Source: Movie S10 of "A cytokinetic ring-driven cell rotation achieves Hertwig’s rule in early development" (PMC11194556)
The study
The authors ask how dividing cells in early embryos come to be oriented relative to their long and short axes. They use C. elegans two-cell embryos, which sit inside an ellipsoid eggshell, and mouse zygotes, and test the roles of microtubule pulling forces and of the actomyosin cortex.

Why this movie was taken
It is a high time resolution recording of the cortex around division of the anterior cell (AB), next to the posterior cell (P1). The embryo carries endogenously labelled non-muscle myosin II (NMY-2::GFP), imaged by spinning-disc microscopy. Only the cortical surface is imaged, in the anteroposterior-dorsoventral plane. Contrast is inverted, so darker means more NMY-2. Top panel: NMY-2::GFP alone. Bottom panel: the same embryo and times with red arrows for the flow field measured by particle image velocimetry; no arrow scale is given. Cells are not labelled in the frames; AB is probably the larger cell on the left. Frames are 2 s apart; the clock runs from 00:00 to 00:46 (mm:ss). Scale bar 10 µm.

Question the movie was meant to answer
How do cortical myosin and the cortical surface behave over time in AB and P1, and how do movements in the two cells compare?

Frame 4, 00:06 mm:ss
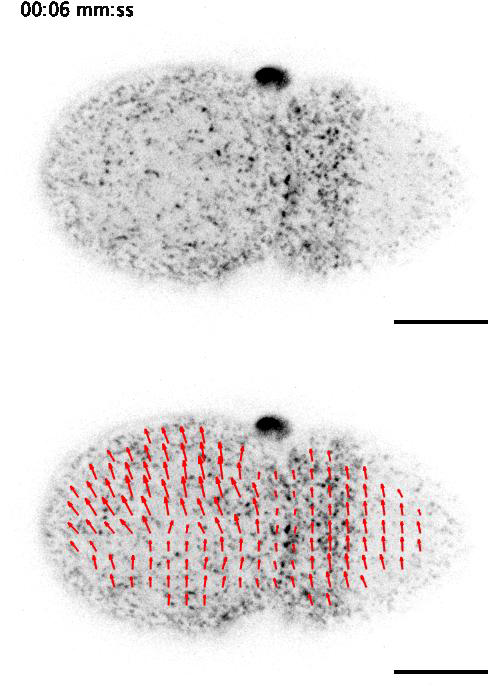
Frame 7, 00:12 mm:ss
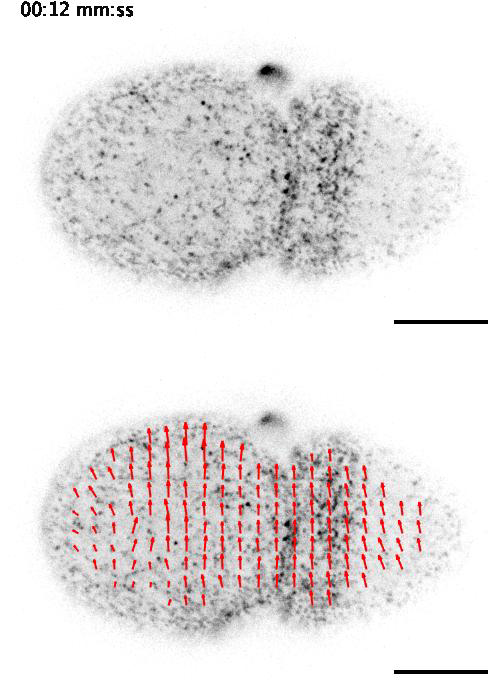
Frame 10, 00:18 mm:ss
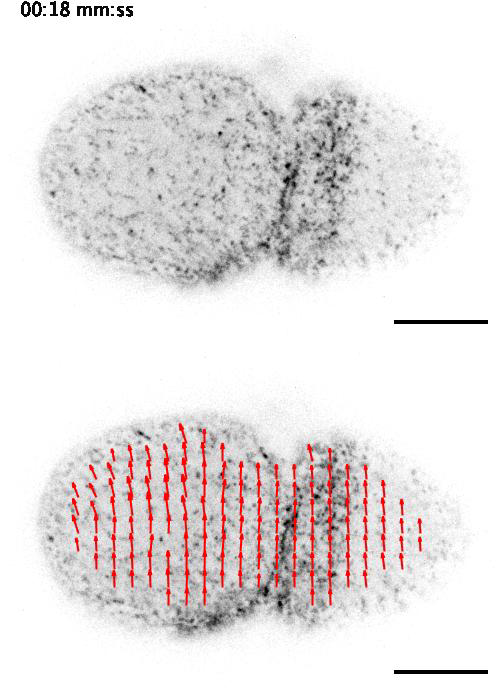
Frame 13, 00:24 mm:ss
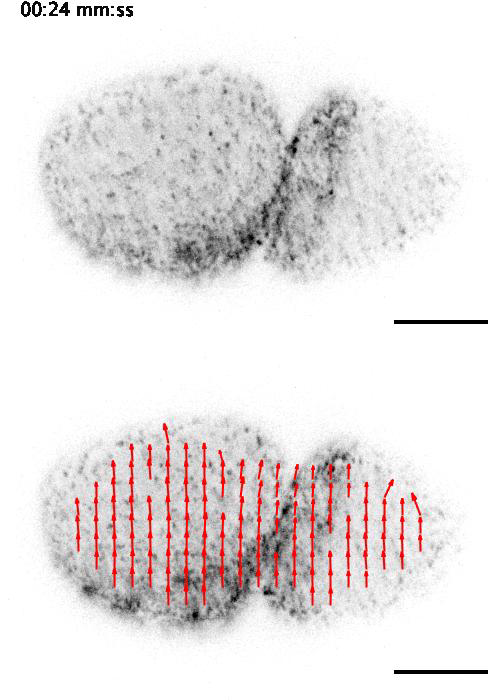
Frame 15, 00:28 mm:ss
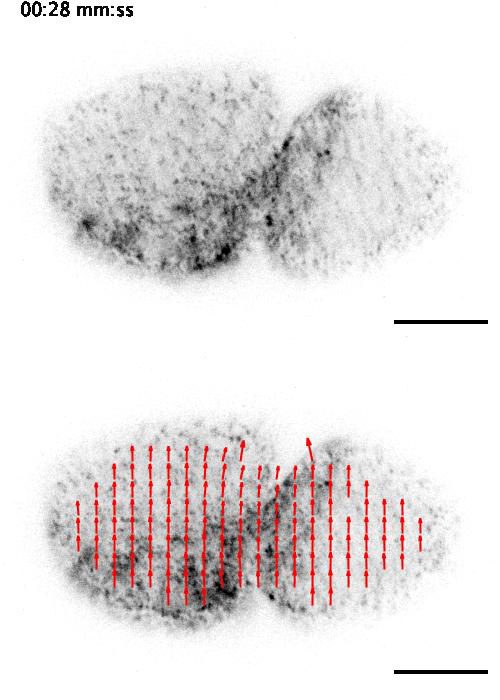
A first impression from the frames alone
The roll accelerates and brakes almost symmetrically over about a quarter turn, as a body leaving an unstable orientation and settling into a stable one would. Seen: the shared surface speed rises from about 0.15 to 0.33, 1.0 and 1.1 µm/s, then falls through 0.8 and 0.45 to 0.1-0.15 µm/s. Total travel is about 19 µm. AB's visible width gives a radius near 12 µm, so this is close to a 90° turn if the girth is roughly round. Inference: an overdamped elongated body turned by a shape-dependent torque, dθ/dt = k sin2θ, would creep at first, grow exponentially, peak halfway and relax exponentially. The peak speed gives k of about 0.09 rad/s, which predicts early growth near 0.18 per s. The threefold rise from 00:18 to 00:24 gives about 0.18 per s, and braking is roughly 0.1-0.15 per s. This favours AB, as it elongates along its division axis, being turned by a non-round eggshell. It is less like a steady myosin treadmill, which would not need to peak at mid-turn or stop as the equator reaches mid-face. Myosin could act indirectly by elongating AB. The fit is rough: the first seconds grow more slowly, and the optimum may reflect a time-varying drive.

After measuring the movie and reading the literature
Embryo rolls from unstable to stable orientation
As the front cell starts to divide, one two-cell worm embryo rolls about a quarter turn inside its shell, speeding up and then slowing almost symmetrically; the source paper already plots and models this orientation-dependent roll, driven by the forming division ring, in 14 recordings.

While the anterior cell AB builds its cytokinetic ring, the surfaces of AB and its neighbour P1 sweep across the embryo together. In this one embryo, speed is near zero for about 6 s, creeps at 0.1-0.2 µm/s to about 15 s, climbs to 1.12 µm/s at 25-27 s and falls to 0.11 by the end. Travel is 19.0 µm for AB and 19.2 µm for P1. Rise (0.13-0.20 per s) and fall (0.13-0.15 per s) are similar, with the peak at mid-path. The tracker recovered imposed shifts exactly. The first reader's description is right.

First, what could not be tested: the true angle, because the cross-section is not in the movie, and the speed curve in a second embryo, because the other movies are too slow. A sin2φ torque with constant k fits (rms about 0.046 µm/s at an assumed radius of 12 µm), but less well at 10.5, 11 or 14, and a sech-shaped pulse in time does as well. One speed trace cannot prove a torque law.

Other embryos say more. Three of three compressed embryos with working myosin turned until the spindle lay along the long axis (one measured, two by eye); the uncompressed S1 embryo and the one with extra pulling and disabled myosin did not. In S2 the spindle waited at 42-48° for about 45 s, where a shape torque is strongest, and only then turned. So the shell gives direction, but a drive must switch on, which argues against a constant one. The reader's elongating-cell cause is also unlikely: rotation reportedly ends before visible ingression.

The paper already contains this. It states Ω = -αT sin2φ for 14 such recordings, attributes the torque to ring tension against the shell, and reports P1 co-rotation. Fig. S7F labels φ=0 stable and φ=90° unstable with peak speed near 45°; Fig. S7B has comparable speeds; Fig. S5B plots a very similar NMY-2 embryo, starting near 75°. The supplement concedes the law is not specific to its mechanism. Fig. 2 supplies the myosin dependence, though rotation is not abolished in nmy-2(ts).

Two results run against a simple reading of the authors' model. Here a drive linear in ring myosin fits worse than a constant one at every radius tried, which may mean early saturation; but a switch-on-then-plateau drive fits too, and the assumed end angle changes the answer. That is a hint from one embryo. The finding is real, partly misattributed in mechanism, and already published.

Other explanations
1. Passive shape torque with constant k, myosin only indirect (the reader's form). For: fits this embryo (rms 0.046 at R = 12) better than a myosin-linear drive (0.108). Against: the S2 pause near 45° (1 embryo); reduced rotation in nmy-2(ts). About 7%.
2. A time pulse of drive unrelated to angle. For: a sech pulse fits equally well here. Against: final angles follow the long axis across compressed embryos and rotation always runs toward φ=0 (Figs. 1B text, 2, S7F). About 4%.
3. Chiral or net-rotating cortical flow. For: such flows exist in the zygote and P lineage, and under loading. Against: P1 matches AB; cytoplasm turns too (Fig. S6A); stops when aligned. About 3%. A small late residue is possible: AB is slower than P1 after 00:34.
4. Drift or encoding artefact. Against: outline stays put while texture moves 19 µm. Under 1%.

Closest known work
PMC11194556 (source, opened) is nearest: same movement, equation and fixed points, 14 AB recordings; the prefactor grows with ring myosin, unlike the reader's constant k. Left as new: nothing in the main claim; only an untested hint that drive is flat in one fast embryo.
PMC6803361 (Singh et al. 2019, passages opened): compression-induced rotational flow in the one-cell embryo; no angle-dependent alignment law in the passages read.
PMC7394549 (Pimpale et al. 2020, passages opened): counter-rotating flows in AB, net-rotating in P lineage; whole-body rotation excluded.
Schonegg et al. 2014: seen only as cited; not opened.

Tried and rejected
Drive growing at 1/13 s without plateau: rms 0.10 in AB at R = 12. Drive as a power of ring signal: exponent -0.07. Linear drive with fitted offset: rms 0.107-0.127. Gaussian time pulse: rms 0.064. Spindle angles by moments failed in S1, S2, S6 and most of S9; peak-finding then worked for S2 and mostly S1 but not S6, so S6 and S9 are judged by eye. Duplicate frames and saturation dismissed.

